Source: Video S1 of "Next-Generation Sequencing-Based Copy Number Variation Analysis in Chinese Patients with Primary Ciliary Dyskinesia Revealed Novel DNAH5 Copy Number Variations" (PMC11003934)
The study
The authors examine Chinese patients strongly suspected of primary ciliary dyskinesia (PCD), an inherited disorder of motile cilia, combining genetic testing with nasal nitric oxide measurement, electron microscopy, immunofluorescence and high-speed video of airway cilia.

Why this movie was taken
It is part of the functional examination of cilia. Nasal tissue was collected with a Rhino-Probe, suspended in L-15 medium and filmed at once at room temperature (25 °C). By file order this should be the sample from Patient 1, a 0.6-year-old girl; the other videos are from an adult patient and a healthy control. The file carries no label, so the match is not certain. Single greyscale panel, differential interference contrast, 63x oil objective, no fluorescent marker. Recorded at 200 frames/s; 173 frames in the file, but it is not stated whether every recorded frame was kept. No clock or scale bar.

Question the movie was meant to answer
Do the cilia on this nasal tissue move, and if so, how?

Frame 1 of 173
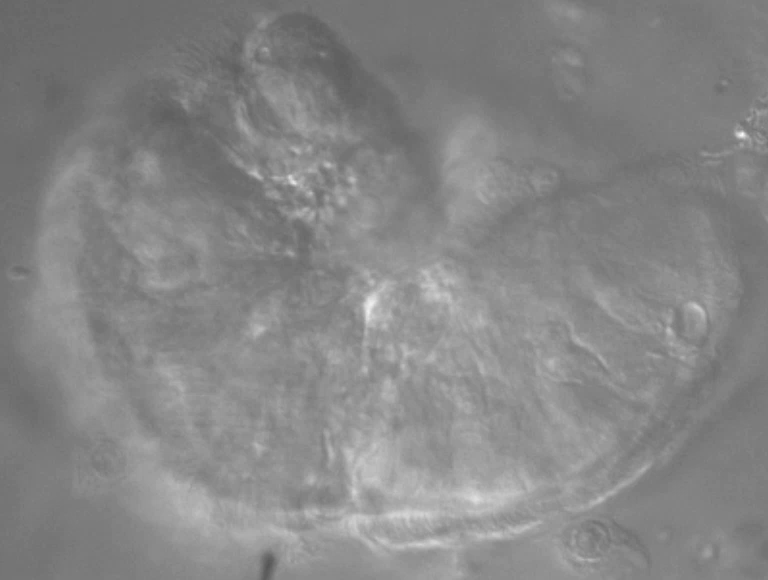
The nasal epithelium here is a scraped fragment that has curled up, as torn airway sheets often do. Its elongated cells fan out from a central cleft, so their free apical surfaces probably face the outer rim. A finely striated border along the lower rim fits a dense row of cilia standing side by side. Fine hair-like projections also show beside the rounded lobe at the top, while the border on the opposite flank is out of focus.

In healthy airway, each multiciliated cell carries roughly 200 cilia. Inside each cilium, dynein arms use ATP to slide the nine outer microtubule doublets past one another, and the central pair and radial spokes help shape this sliding into a fast power stroke and a slower recovery stroke. Neighbouring cilia beat in waves that move mucus, typically several times a second at room temperature. In PCD, defects in this machinery can leave cilia still, stiff, rotating or weakly beating, so the presence of cilia does not establish function.

The fragment keeps its cell-to-cell organisation and apparently its cilia, but one frame cannot show whether they move. At 200 frames/s, 173 consecutive frames would cover about 0.9 s, enough for several normal beats. Scraping damage could also stop cilia, so stillness alone would not prove an inherited defect.

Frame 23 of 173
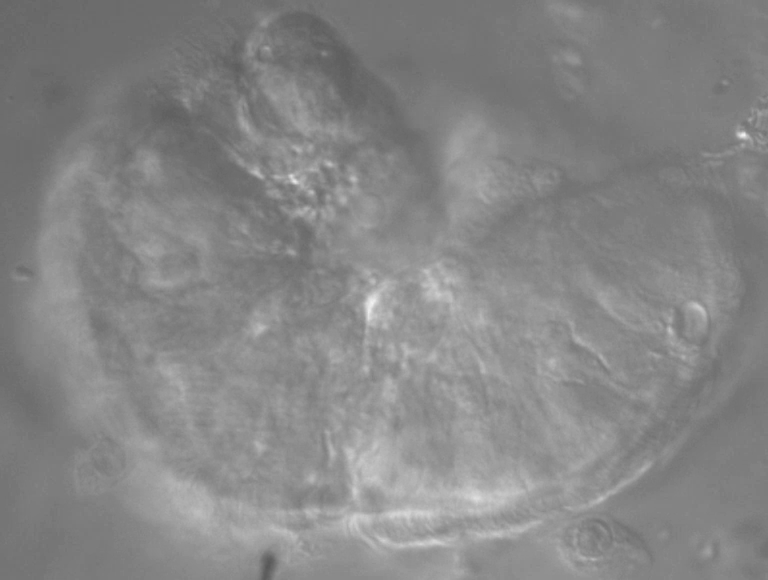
The cilia show no clear beat over this interval. Along the lower rim, the ciliated row keeps its striations and tilt, with no sweeping tips or travelling wave. The projections beside the top lobe are less still: beyond a slight drift of the whole fragment, their tips waver irregularly while the lobe behind them keeps its shape. Thermal jostling of passive cilia or weak, uncoordinated dynein activity could do this.

If every frame was kept, about 0.11 s has passed, roughly one beat at the 6-12 Hz reported for healthy nasal cilia at 21-24 °C (PMC10527713, PMC8305583). The interval may be longer. In the study's third video, apparently the healthy control, cilia beat once every 4-5 frames, which at 200 frames/s would mean an impossible 40 Hz or more. That file therefore skips frames or was recorded more slowly; made the same way, this interval would hold about five beats. Free particles shift only slightly, so they give no sign of strong flow past the fragment.

The dynein arms are therefore probably not producing full, coordinated bends in the focused cilia. Missing or inactive arms would explain this, but so would scraping damage or ATP loss. Slow or intermittent beating is not yet excluded.

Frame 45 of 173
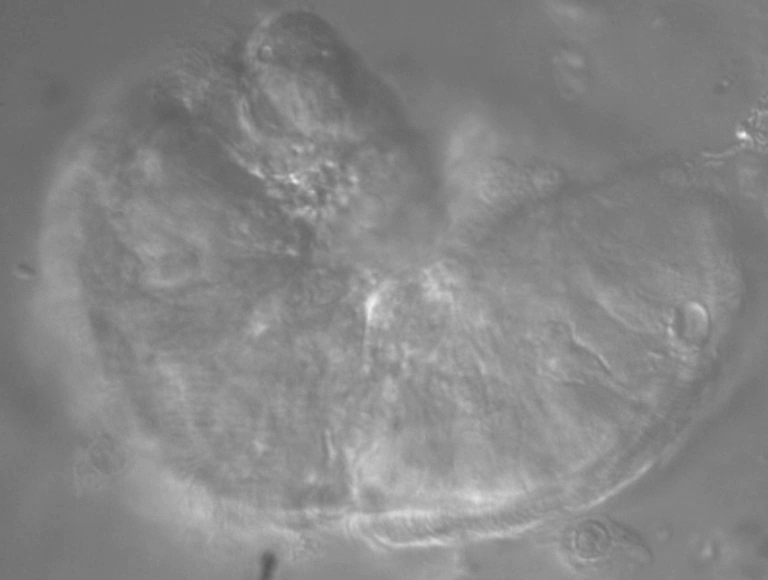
The cilia still show no beat. The striated row along the lower rim holds the same lie throughout, not just at the start and end. This matters because cilia caught one full beat apart could look unchanged, whereas a normal stroke would have passed through visibly different positions in between. The projections beside the top lobe keep their general direction, but their tips go on wavering by a small part of their length, with no common rhythm. At least 0.22 s has now elapsed, roughly one to three normal beats at room temperature, so the case against ordinary beating is stronger.

The surroundings agree: the loose rounded cells close to the lower rim are neither carried far nor spun. The fragment turns by only about 0.2° and drifts slightly in one direction; it does not rock back and forth, as detached epithelium with vigorously beating cilia can. A fuzzy fringe low on the blurred flank changes slowly, but it is too far out of focus to show whether its cilia move.

Dynein-driven sliding is probably absent or too weak to make a full stroke. The wavering tips could be passive. The movie cannot separate a dynein-arm defect from injury or energy loss, and slow or intermittent beating remains possible.

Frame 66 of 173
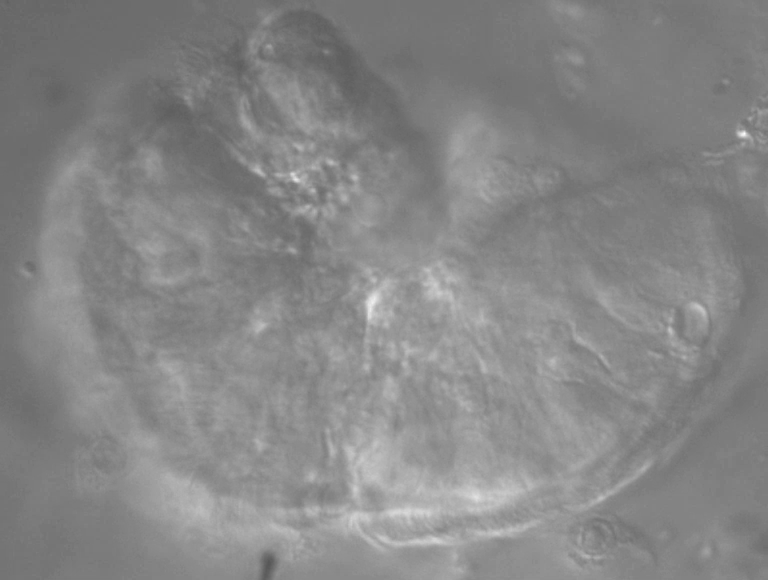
The cilia remain without a beat, now for at least 0.33 s, or roughly two to four normal beats at room temperature. Along the lower rim the striated row keeps its spacing and tilt, with no sweep or travelling wave. The projections beside the top lobe again waver at their tips without a regular stroke.

The fluid around the fragment moves more than the cilia do. The loose cell near the lower rim slides along it by about a tenth of its own length and then starts to return, and the small particle beside the opposite flank moves the same way at the same time. Near the end of the interval the whole fragment steps slightly within a single frame, and free bodies beyond the lower rim swing toward it. One brief back-and-forth shared by both sides fits a nudge or slosh of the bath better than a local ciliary current, since the cilia nearest the loose cell show no stroke.

Beating somewhat slower than normal now looks unlikely in the rim cilia, unless it is very slow or intermittent. Nothing here tells why dynein is not producing full bends.

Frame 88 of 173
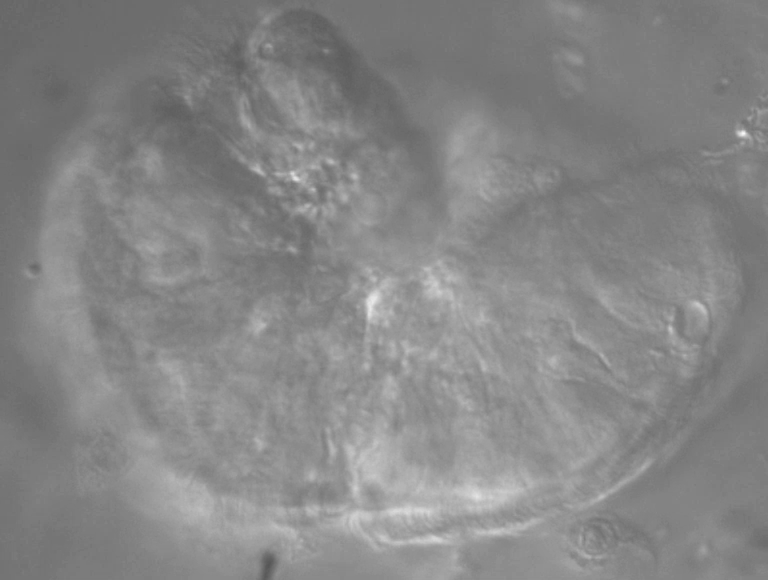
The focused cilia still make no visible power or recovery stroke, now over at least 0.43 s, or roughly three to five normal beats at room temperature. The striated row along the lower rim keeps its tilt. The projections beside the top lobe keep wavering by small, irregular amounts and do not swing out and back together.

The free bodies beyond the lower rim keep slipping toward the fragment, fast at first and then slower, as a bath disturbance would die away. The small particle beside the blurred flank creeps a short way toward the epithelium. Its outline has gone from rod-like to round, so it has probably tumbled until it is seen end-on, as a small rod does by rotational Brownian motion. The loose cell by the lower rim shifts slightly back and forth. Weak flow from unseen cilia on the blurred flank cannot be excluded, but no beating is visible there.

The continued lack of strokes makes ordinary beating in the focused cilia unlikely. Whether dynein is defective or the tissue was injured remains open.

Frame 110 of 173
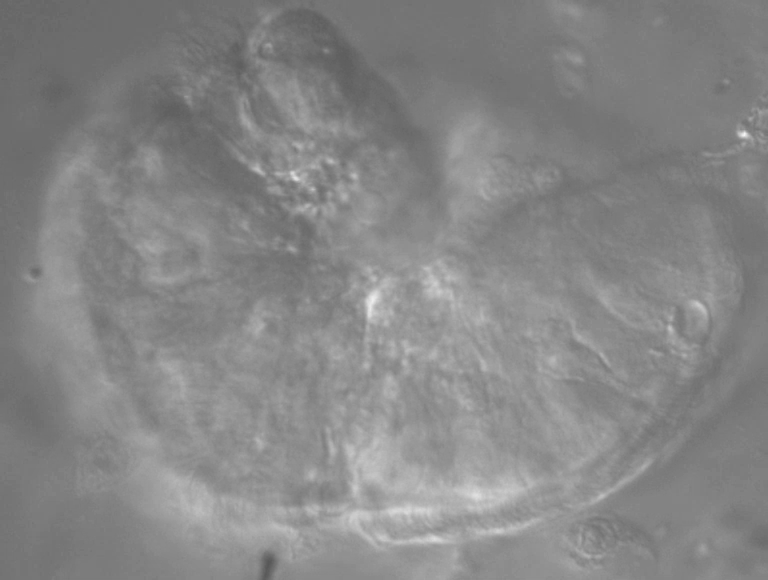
The cilia in focus still do not beat. At least 0.55 s has passed, or roughly three to seven normal beats at room temperature. The striated row along the lower rim keeps its lie throughout, with no stroke, rotation or local twitching, and the cells behind it stay in place. Beside the top lobe the projections stay anchored at their bases, but their tips continue to waver irregularly.

The small particle beside the blurred flank stops creeping toward the epithelium: it slips a short way along the flank, then almost stalls. This uneven path fits Brownian motion with slight bath drift better than sustained ciliary flow. The flank itself shows only slow, blurred texture changes, so weak movement there remains untested.

A whole row lying still together suggests that dynein-driven bending is lost across many cells rather than in a few cilia. A shared inherited defect would do this, but so would injury or energy loss throughout the fragment. The wavering projections are probably freer to move because they are splayed apart, though a trace of motor activity cannot be excluded.

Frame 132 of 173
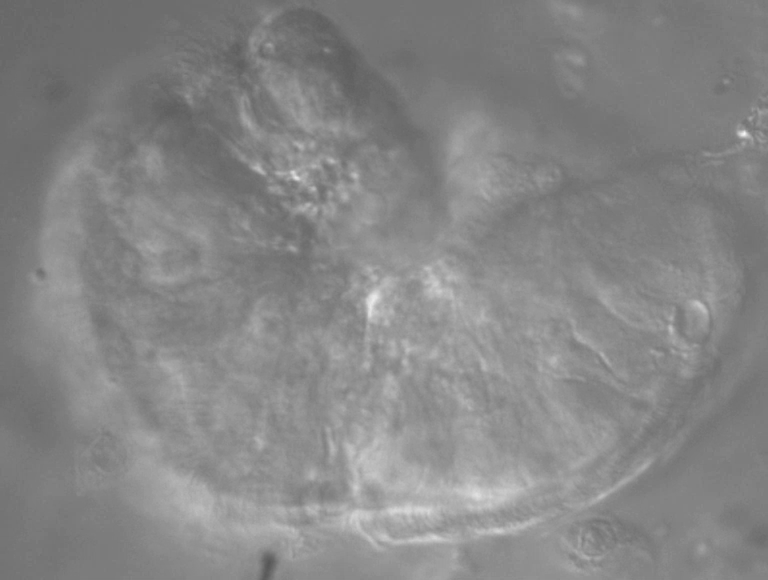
The rim cilia remain still, now for at least 0.66 s, or roughly four to eight normal beats at room temperature. The projections beside the top lobe do change here: some lie flatter for a few frames, then return to their earlier slant. This brief, partial shift has no quick power stroke or repeat within the interval, so it is not a normal beat.

In other PCD studies, central-pair defects can leave cilia circling and some dynein defects leave them stiffly flickering. Loss of both outer and inner arms can leave cilia nearly immotile, with residual movement of about 1 Hz in fresh nasal tissue, against about 6 Hz in healthy controls (PMC12347484). The still row with faintly moving tips resembles this last pattern, but passive wavering looks alike and the movie cannot identify a missing part.

The small particle beside the blurred flank wanders back and forth along it, then slips slightly toward the epithelium, still an uneven path that fits Brownian motion with weak drift. The loose cell by the lower rim begins to lose contrast, probably by moving out of focus. Neither shows cilia-driven flow, and injury or energy loss remains possible.

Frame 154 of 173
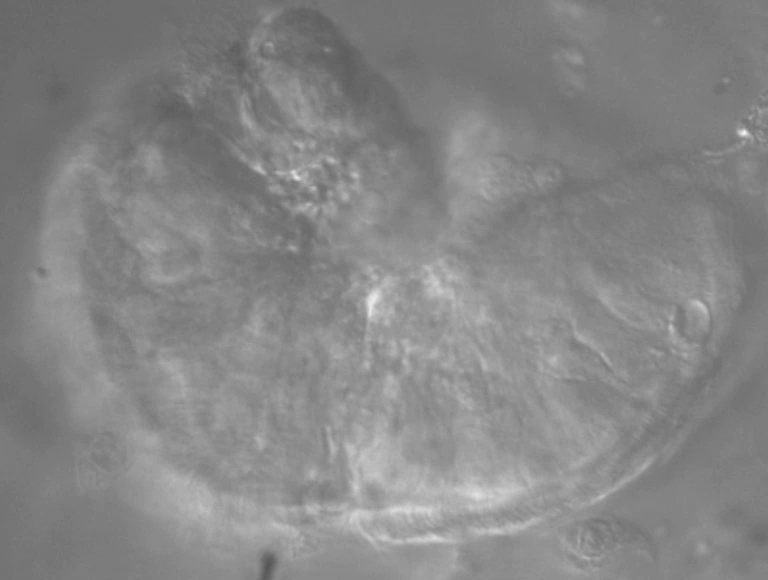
The cilia in focus still do not beat. The row along the lower rim keeps its lie, and the cells behind it only follow the fragment's slow drift. The tips beside the top lobe still waver irregularly, no more and no less than before, so there is no sign of a beat starting up or dying away. At least 0.77 s has passed, or roughly five to nine normal beats at room temperature.

The particle beside the blurred flank barely shifts, and a small paired particle out in the medium hardly changes. The bath is therefore quiet, and nothing shows ciliary flow.

Cilia this inactive would move no mucus, which in the living nose leaves clearance to coughing and sneezing. The cells stay attached without visible new blebbing, but that does not prove they have ATP. In other PCD work, regrowing cilia in culture helps separate inherited defects from damage: secondary dyskinesia lessened, while ciliary function stayed abnormal in PCD (PMC3934921). This movie alone cannot make that distinction.

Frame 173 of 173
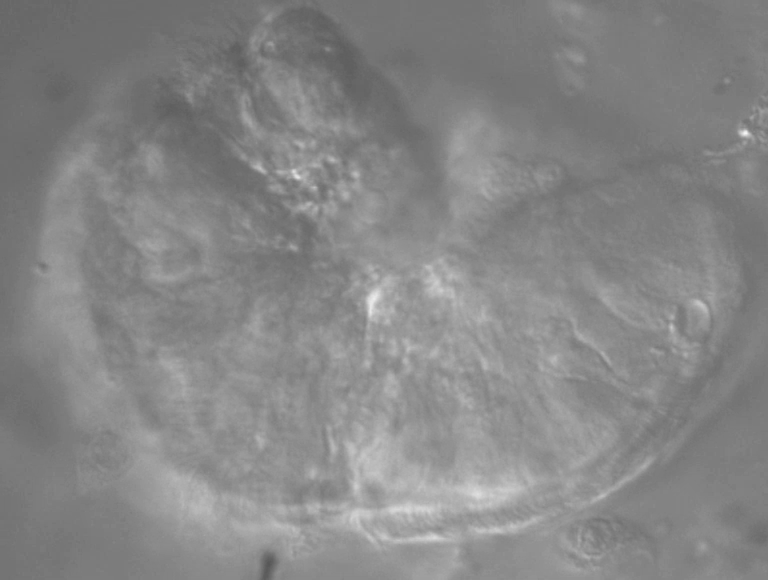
The rim cilia stay without a beat to the end of the recording. The row along the lower rim keeps its tilt and spacing, and the projections beside the top lobe still waver at their tips without a stroke or a regular circle. The particle beside the blurred flank slips about half its width along the flank, an isolated move that again fits diffusion or weak drift rather than steady cilia-driven flow.

The movie covers at least 0.86 s, or roughly five to ten normal beats at room temperature, and more if frames were skipped. The answer to its question is therefore that these cilia are present but do not visibly beat; the only movement in them is a small irregular wavering beside the lobe. The blurred flank remains untested, as do beats separated by longer pauses.

Dynein-driven bending is probably lost or nearly lost across this stretch of epithelium. Severe dynein-arm loss would explain that, but so would injury or energy loss. Electron microscopy, immunofluorescence and genetic testing could identify a missing component, and repeat sampling or culture could test for acquired damage.

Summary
Nasal multiciliated cells normally move mucus when dynein arms use ATP to slide microtubule doublets, bending many cilia in coordinated waves. This curled epithelial fragment keeps its cell-to-cell organisation and has cilia along the lower rim and beside the top lobe, but those in focus never visibly beat. From frame 1 (0 s) through frames 45, 88 and 132 (at least 0.22, 0.43 and 0.66 s) to frame 173 (at least 0.86 s), the lower-rim row keeps its lie, with no stroke, rotation or travelling wave. The projections beside the lobe are not fully still: their tips waver by a small part of their length, irregularly and without a power stroke.

The whole fragment drifts and turns by about 0.4°, with one small step near frame 63. Around frames 45-75 free bodies on both sides move briefly one way and then back, which fits a disturbance of the bath rather than beating. The system is thus ciliated but apparently unable to produce effective bends, which would leave mucus unmoved. The cause, whether an inherited motor defect or injury or energy loss, is not shown.

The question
The cilia in focus do not visibly beat. The movie answers this clearly for the lower rim, where the row is as steady as the cells behind it. Beside the lobe the answer is no beat but slight irregular wavering, either passive or a trace of motor activity. In the study's third video, apparently the healthy control, the whole ciliated border visibly beats and a free particle is swept along it. The frames examined between the note frames matter because widely spaced frames could catch a beating cilium at the same phase. At the 6-12 Hz reported near room temperature (PMC10527713, PMC8305583), 0.86 s holds about five to ten beats. Beats separated by long pauses and cilia on the blurred flank remain untested. The pattern is compatible with severe dynein-arm loss, but does not diagnose PCD or identify the patient.

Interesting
1. The movie may span longer than 0.86 s. Cilia in the apparent control video beat once every 4-5 frames, which at 200 frames/s would be over 40 Hz, far above any healthy rate. That file must skip frames or run slower; if this one does too, 173 frames would hold nearly 40 beats (moderate confidence for the control, low for this file). The original recordings with time stamps would settle it.

2. The tips beside the lobe waver while the lower-rim row does not. Splayed cilia may simply be freer to jostle thermally, or a little dynein activity may remain, as in patients lacking both dynein arms whose nasal cilia kept about 1 Hz of movement (PMC12347484). Comparing the wavering before and after a dynein inhibitor or ATP depletion would separate these (low confidence for either).

3. The particle beside the blurred flank goes from rod-like to round in outline and travels inward by more than its own width, then wanders along the flank. Tumbling with Brownian motion and bath drift explains this; weak flow from unseen cilia is possible (low confidence). Tracking beads at several focal depths would test it.

4. Loose rounded cells lie near the rim, and a smooth oval body sits within the fragment near its edge. The loose cells could be shed epithelium or leukocytes; the oval body could be a vacuole, mucus or an enclosed cell. Their presence is fairly certain, their identity is not. CD45, E-cadherin, MUC5AC and DNA staining, plus viability dyes, would help and would also test for scraping damage.

